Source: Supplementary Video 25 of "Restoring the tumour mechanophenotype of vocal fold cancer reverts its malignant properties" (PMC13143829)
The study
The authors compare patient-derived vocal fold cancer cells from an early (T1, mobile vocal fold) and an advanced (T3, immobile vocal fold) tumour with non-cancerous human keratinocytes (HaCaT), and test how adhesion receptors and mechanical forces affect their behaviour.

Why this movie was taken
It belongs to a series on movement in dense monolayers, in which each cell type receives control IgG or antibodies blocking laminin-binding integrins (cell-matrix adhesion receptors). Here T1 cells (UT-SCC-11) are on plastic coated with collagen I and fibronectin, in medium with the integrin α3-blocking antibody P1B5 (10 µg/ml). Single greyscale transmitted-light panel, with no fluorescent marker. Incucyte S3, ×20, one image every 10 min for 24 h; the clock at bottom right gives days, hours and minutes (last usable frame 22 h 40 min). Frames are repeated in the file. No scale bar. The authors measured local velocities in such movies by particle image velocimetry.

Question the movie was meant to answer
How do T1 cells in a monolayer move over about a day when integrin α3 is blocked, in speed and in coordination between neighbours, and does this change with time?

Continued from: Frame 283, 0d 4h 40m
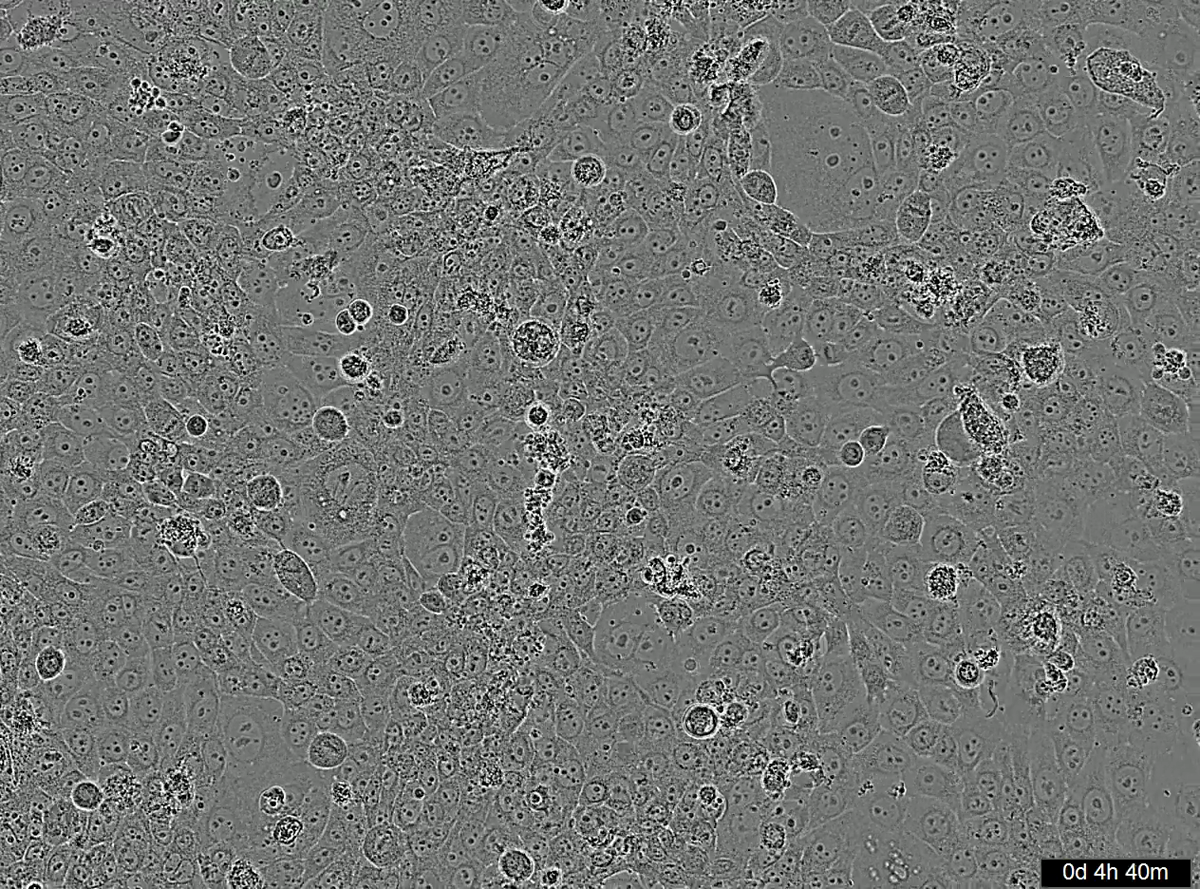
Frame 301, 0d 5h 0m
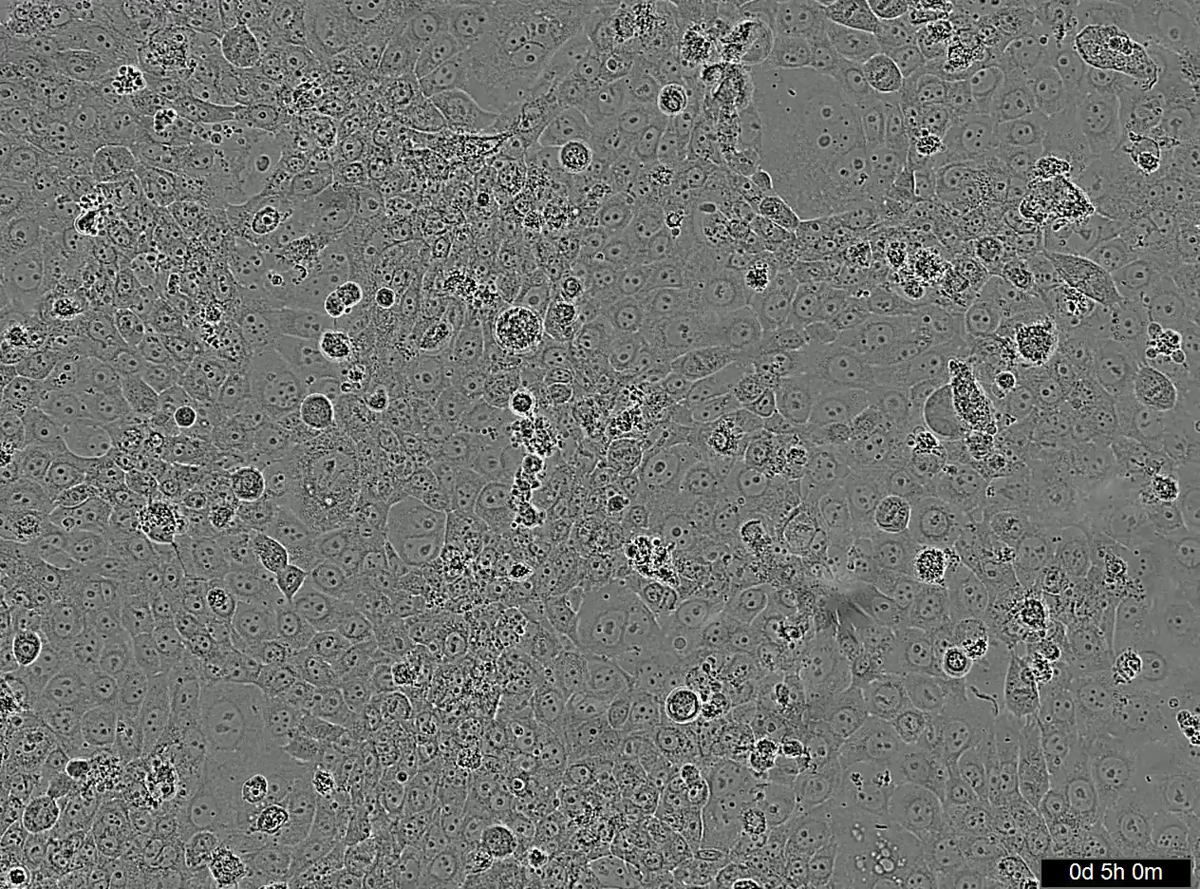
Several T1 cells complete division under P1B5 and re-enter the layer. Two of the rounded neighbours of the flat giant cell split by 4h 50m, and by 5h their daughters are flattening along its border, which supports the earlier reading of mitosis. Left of centre, a large oval cell with a banded interior cleaves between 4h 50m and 5h into two attached daughters. The pair formed in the right half at 4h 40m has spread almost completely, while another right-half cell finishes rounding. The two bodies of the tailed right-half cell are also flat by 4h 50m, in line with the cell's long tail, as expected for daughters re-spreading along attachments kept through mitosis. Remaining matrix receptors therefore still support re-spreading within about 20 minutes.

Most cells shift about half a diameter, at the earlier pace. Cells on the left and in the centre go farther sideways than right-half cells, so shear continues beyond any uniform drift. The new blurred, radiating mark in the lower right is probably out-of-focus material, not a wound, though it could disturb velocity measurements there.

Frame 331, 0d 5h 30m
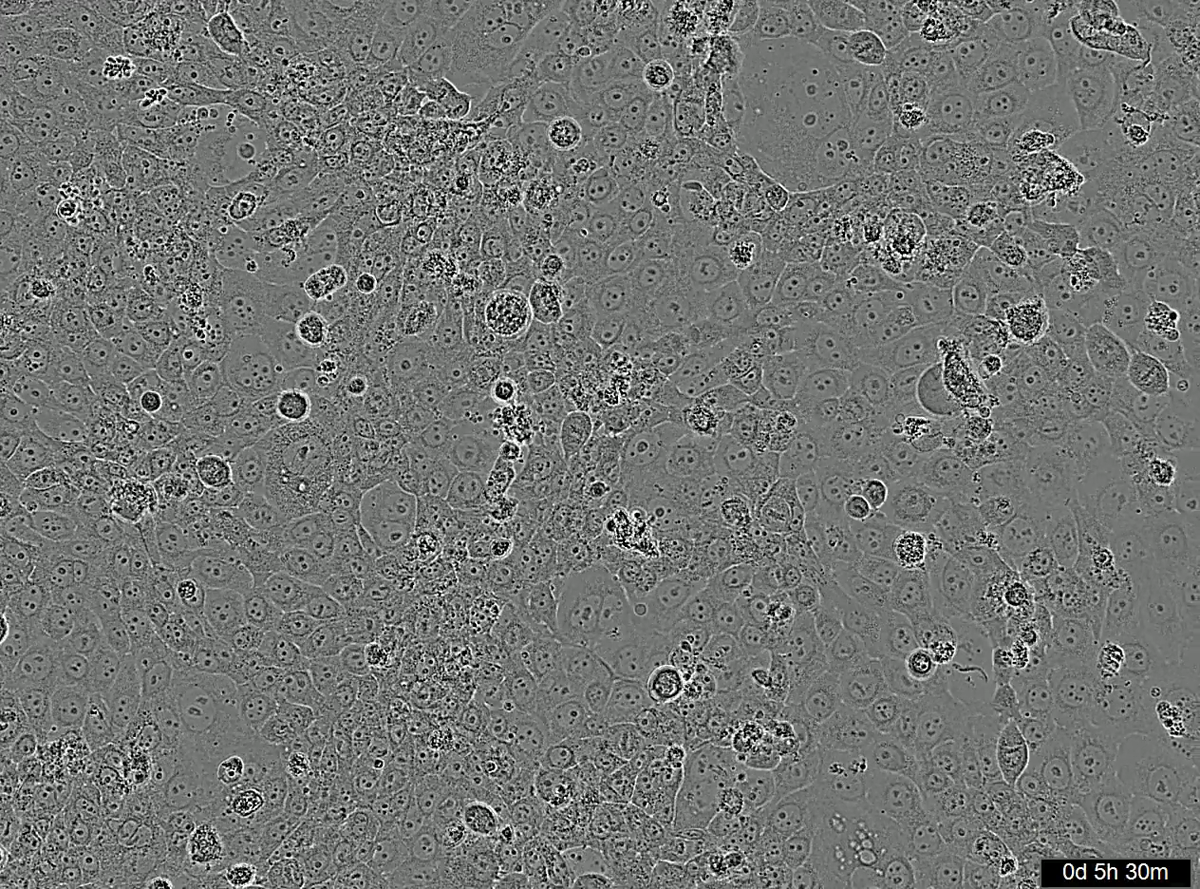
The T1 sheet keeps flowing and dividing under P1B5, though it begins to slow: most cells shift about 0.6 of a diameter in 30 minutes, roughly a sixth less than over the first five hours. Denser local packing or weaker traction could both cause this, and this movie cannot separate them.

A rounded right-half cell cleaves between 5h 20m and 5h 30m into two round, touching daughters. Near the centre, a spindle-shaped cell shows a metaphase-like plate at 5h 10m, separating bands, probably anaphase chromosomes, at 5h 20m, and loses its raised body by 5h 30m. Its tapered, attached shape supports the idea that some cells divide without fully rounding, probably anchored by remaining integrins, although its daughters are not resolved. In the lower right, a narrow cell thickens into an oval with a metaphase-like plate. The banded cell that cleaved left of centre by 5h has blended into the layer by about 5h 20m.

Lower-left cells move mainly sideways, whereas the flat giant cell and its upper neighbours also advance toward the upper edge, so regional shear persists. The radiating mark vanishes by 5h 10m, confirming that it was no wound.

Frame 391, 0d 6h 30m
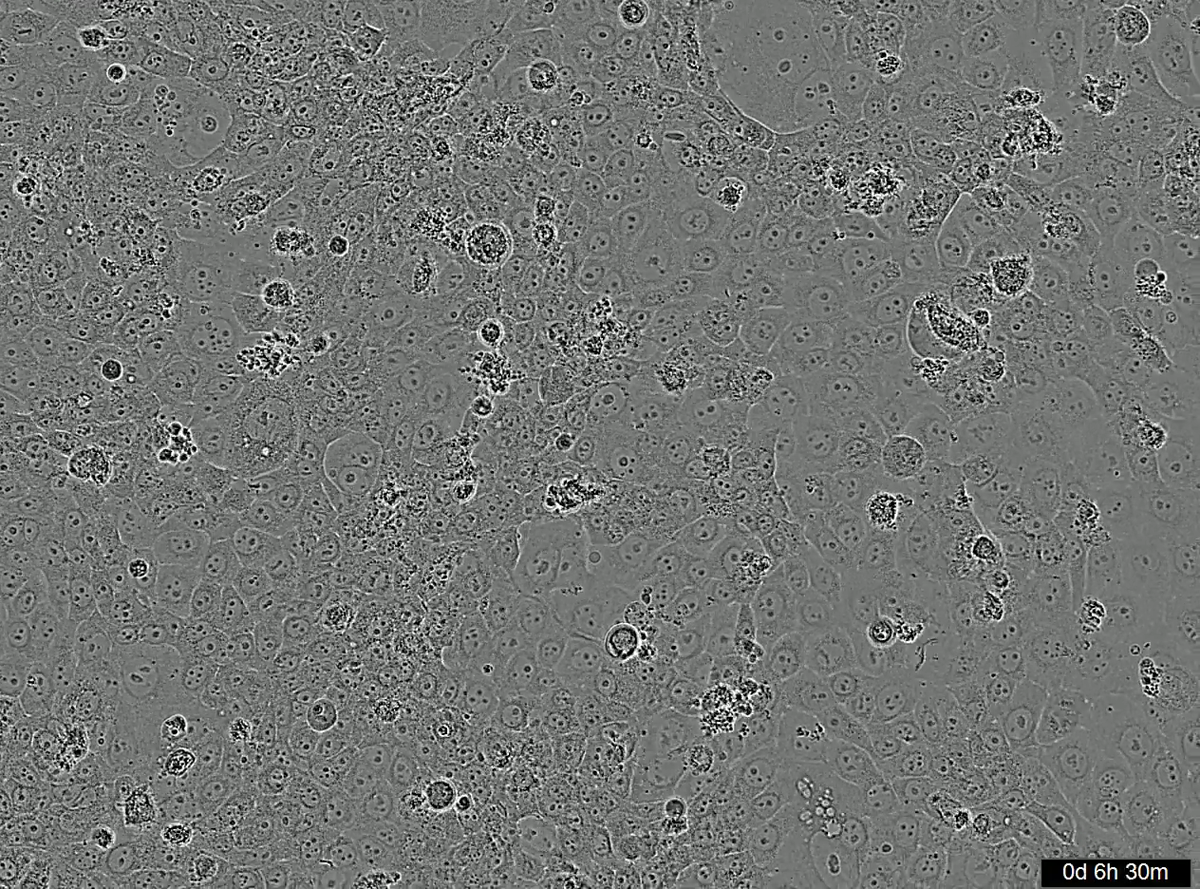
Cell death becomes conspicuous beside the giant cell of the T1 sheet. Two smooth round cells break into blebbed clusters by 5h 50m, and one keeps spreading into scattered fragments, a sequence typical of apoptosis. Neither had just rounded up: the one at the giant cell's upper border had been round since about 1h, and the other for at least an hour. Death after a stalled mitosis is therefore a good guess for the first, and in other cancer cells such arrest often ends in death or slippage (PMC3006339). Loss of matrix survival signalling is another possible cause, and the movie alone cannot assign these deaths to P1B5.

Normal division continues right next to them. A spread cell on the giant cell's lower border draws up by 5h 50m, shows a metaphase-like plate at 6h to 6h 10m, splits by 6h 20m and is flat by 6h 30m, all within about 40 minutes. The right-half pair formed by 5h 30m is flattening by 5h 50m, and two right-half cells newly round up by 6h 20m.

The layer around the dying cells stays closed as it shifts a little over one cell diameter in the hour, a slower pace than in the first hours. Lower-left cells travel two to three times farther sideways than far-right cells, so regional shear persists.

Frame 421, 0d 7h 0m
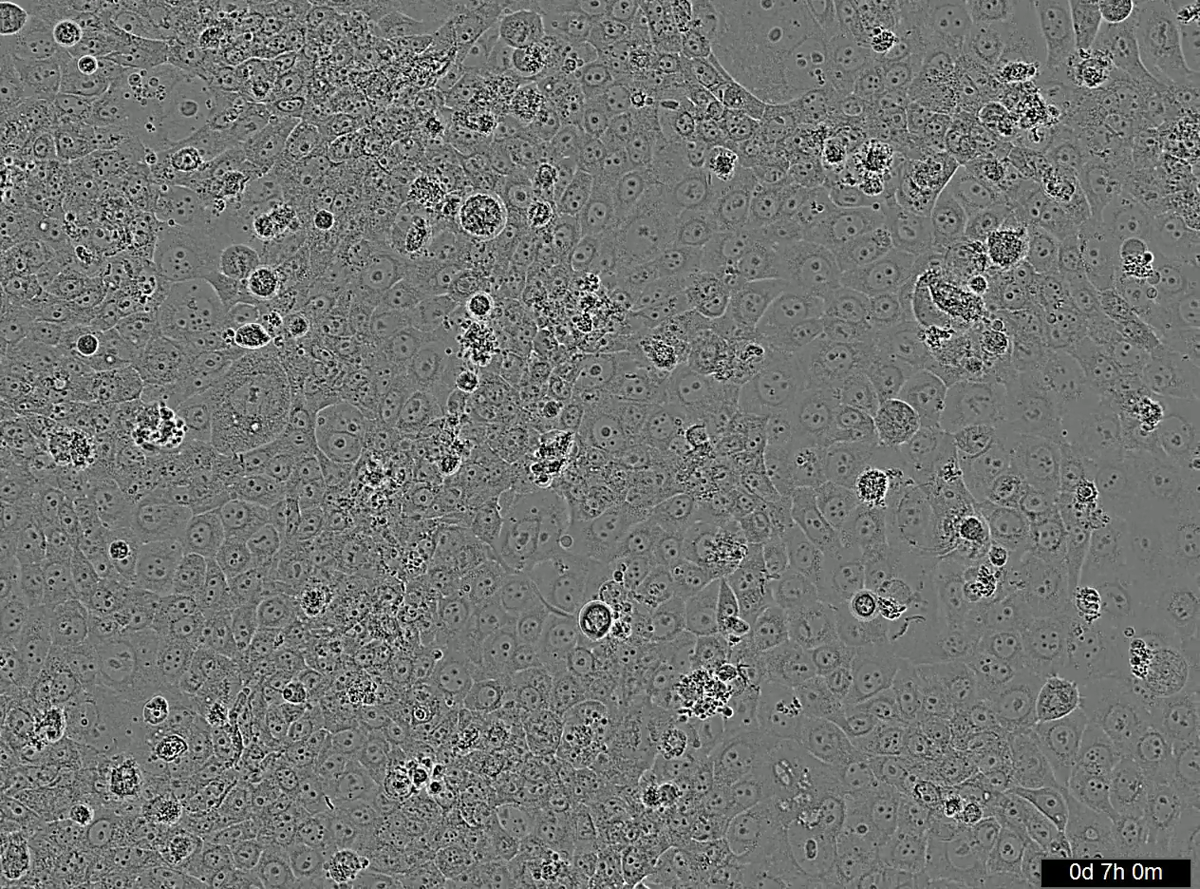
Death and probable entry into mitosis continue side by side in the T1 sheet under P1B5. In the lower left half, a smooth round cell stays intact until 6h 50m and breaks into a blebbed cluster by 7h, a switch within one interval that fits apoptotic blebbing and reinforces the caution about reading every round cell as mitotic. The blebbed cluster just above the giant cell instead draws together into a dense, smooth-edged oval by 7h, probably late apoptotic contraction with loss or clearance of loose blebs, so clusters do not all end by scattering.

Beside it, a spread cell pulls in its margins at 6h 40m and is largely rounded by 7h. A lower-right polygonal cell retracts in the same way, probably also towards mitosis.

Most cells travel about half a diameter, at the earlier pace. Upper-left cells move mainly sideways and right-half cells almost entirely toward the upper edge, so neighbouring regions keep stretching and shearing gradually, beyond any uniform drift.

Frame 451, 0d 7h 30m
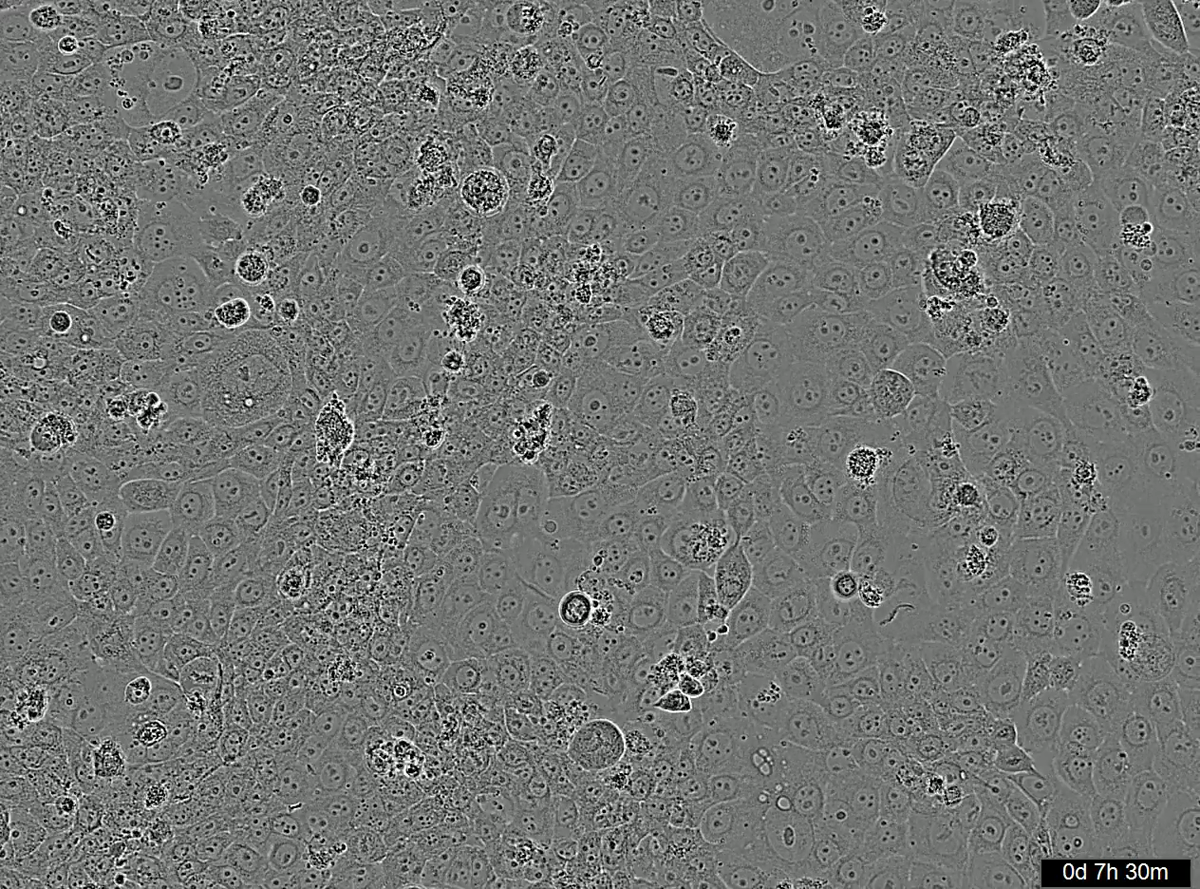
A large T1 cell beside the giant cell dies straight from the spread state. It is flat and smooth with a clear nucleus at 7h, granular across its body by 7h10m, and contracted into a dense, pointed body by 7h30m. This fits apoptotic blebbing and actomyosin contraction, though lysis remains possible. It does not visibly detach first, so simple loss of adhesion is not the obvious trigger. Neighbours already occupy most of its former area and no gap opens, probably through spreading and retained junctions.

Both cells that rounded by 7h follow the mitotic path. The lower-right one is a pair by 7h10m and angular, flattening daughters by 7h30m. The one above the giant cell elongates and flattens, although its cleavage is not resolved. A large lower-centre cell newly rounds, probably for mitosis.

Pace is similar, about half a diameter. Upper-centre cells move almost purely toward the upper edge while left-side cells also go sideways, so regional shear persists on top of possible drift.

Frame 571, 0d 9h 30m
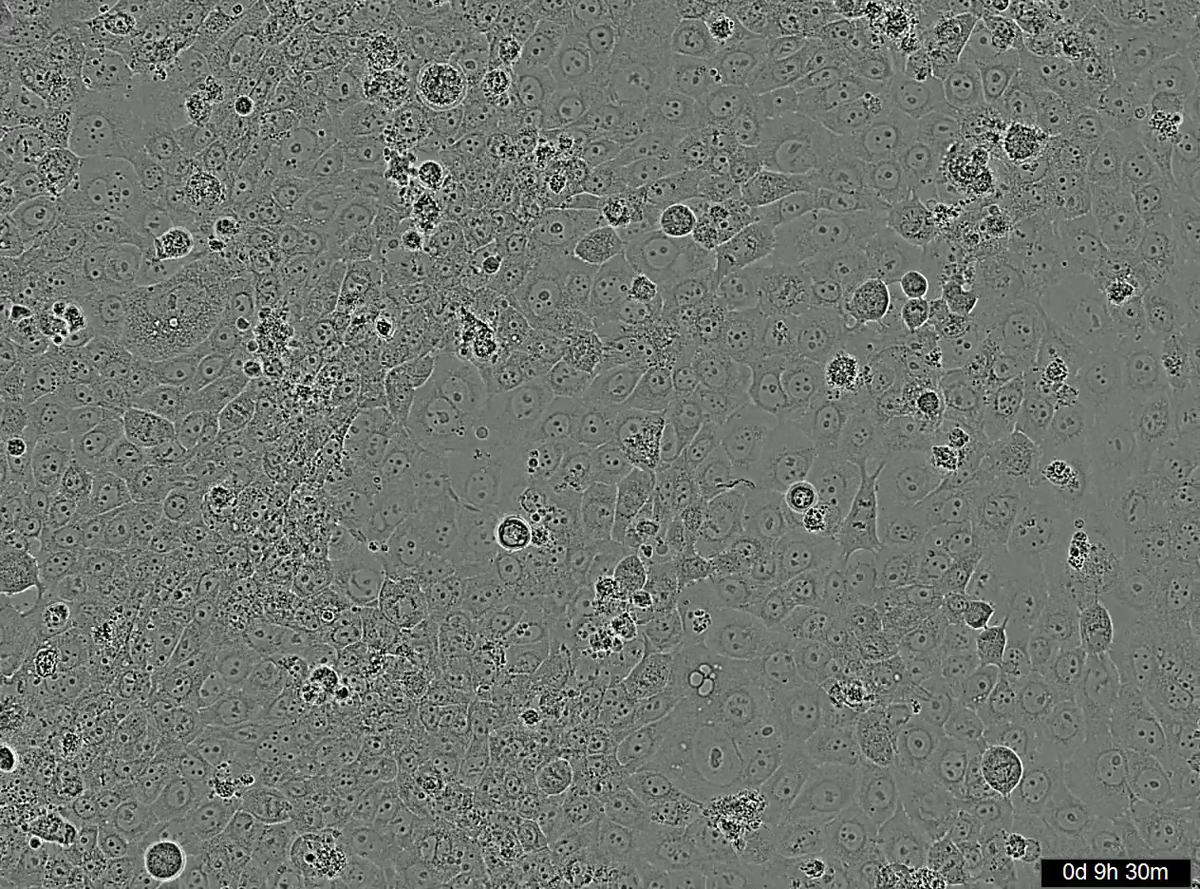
The T1 sheet keeps flowing and turning over under P1B5, but cells spend very different times round. The large lower-centre cell shows a three-armed figure at 7h 40m and has cleaved by 7h 50m into three rounded daughters, probably a multipolar division; they flatten by about 8h. A far-right cell rounds by 8h, is dividing at 8h 30m and then merges into the layer. Near the right-half cluster, one of several newly rounded cells becomes two between 9h and 9h 30m. By contrast, the large right-half cell that rounded by 7h stays round throughout without cleaving, and so does a big granular round cell in the upper left half; both are probably arrested, dying or loosely attached.

The cell that died beside the giant cell rounds up by 8h 30m, then loosens into fragments by 9h 30m while the layer stays closed around it.

Cells travel roughly two and a half diameters in two hours, keeping the slower pace reached after about 5h 30m. The giant cell moves about equally sideways and toward the upper edge, while right-half cells move mainly upward, so regional shear persists.

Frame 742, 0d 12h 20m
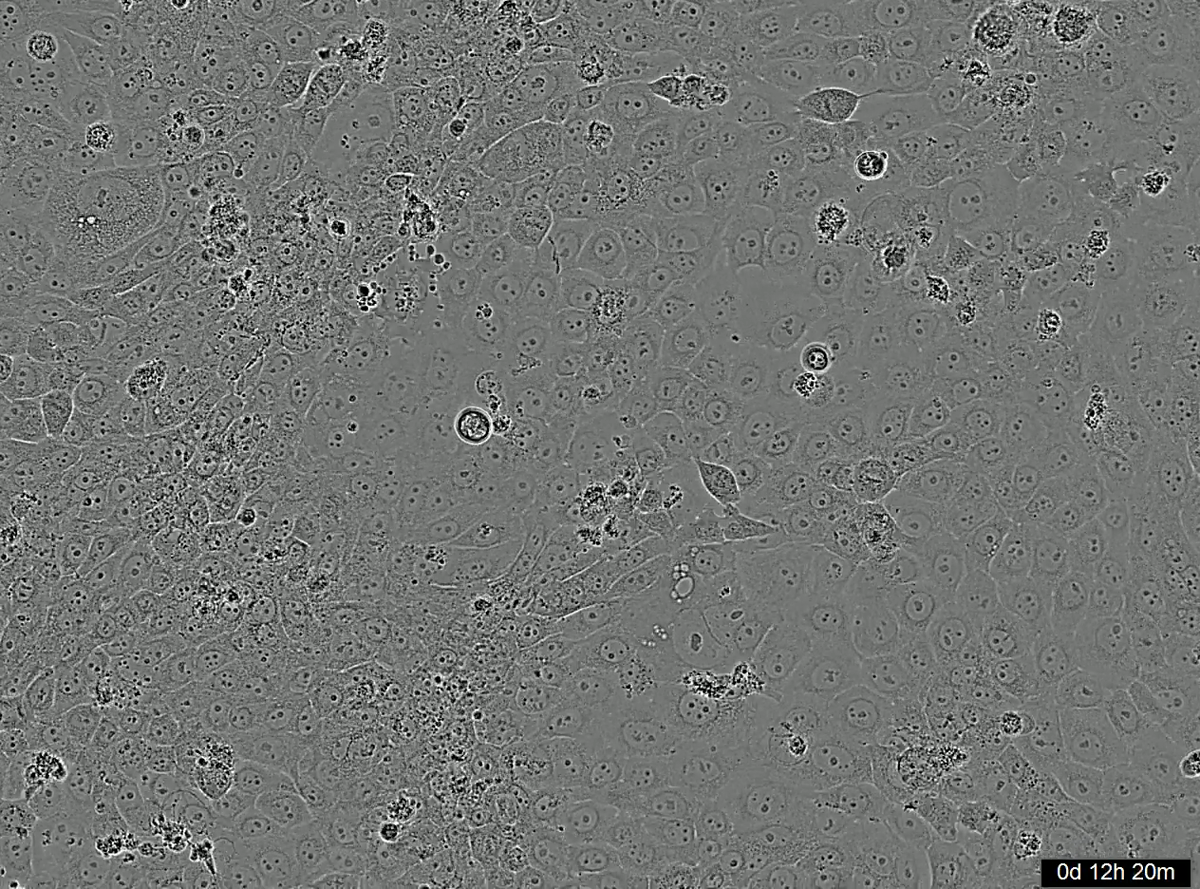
The T1 sheet remains fluid under P1B5, but its motion is spreading apart sideways. Over nearly three hours most cells move about three diameters, mainly toward the upper edge and a little more slowly than in the previous two hours. The giant cell still also drifts sideways, though now more upward than sideways, whereas parts of the right half move slightly the opposite way, a divergence no uniform drift can produce. Between these regions, beside a second very flat giant cell, neighbours now lie elongated in a diagonal band, probably stretched or sheared through retained junctions.

Rounded cells again meet opposite fates. The large right-half cell that has been round since about 7h begins to flatten by 10h 50m without resolved daughters, bursts into blebs by 11h 20m, and condenses by 12h 20m. Some four hours of rounding, then flattening and death, would fit mitotic slippage followed by apoptosis, though no chromosome marker shows it. A smooth round cell at the lower left blebs by 9h 50m. Meanwhile, a right-half cell with a metaphase-like plate at 11h 20m becomes a probable daughter pair by 11h 50m, which re-spreads by 12h 20m. The layer closes around both outcomes.

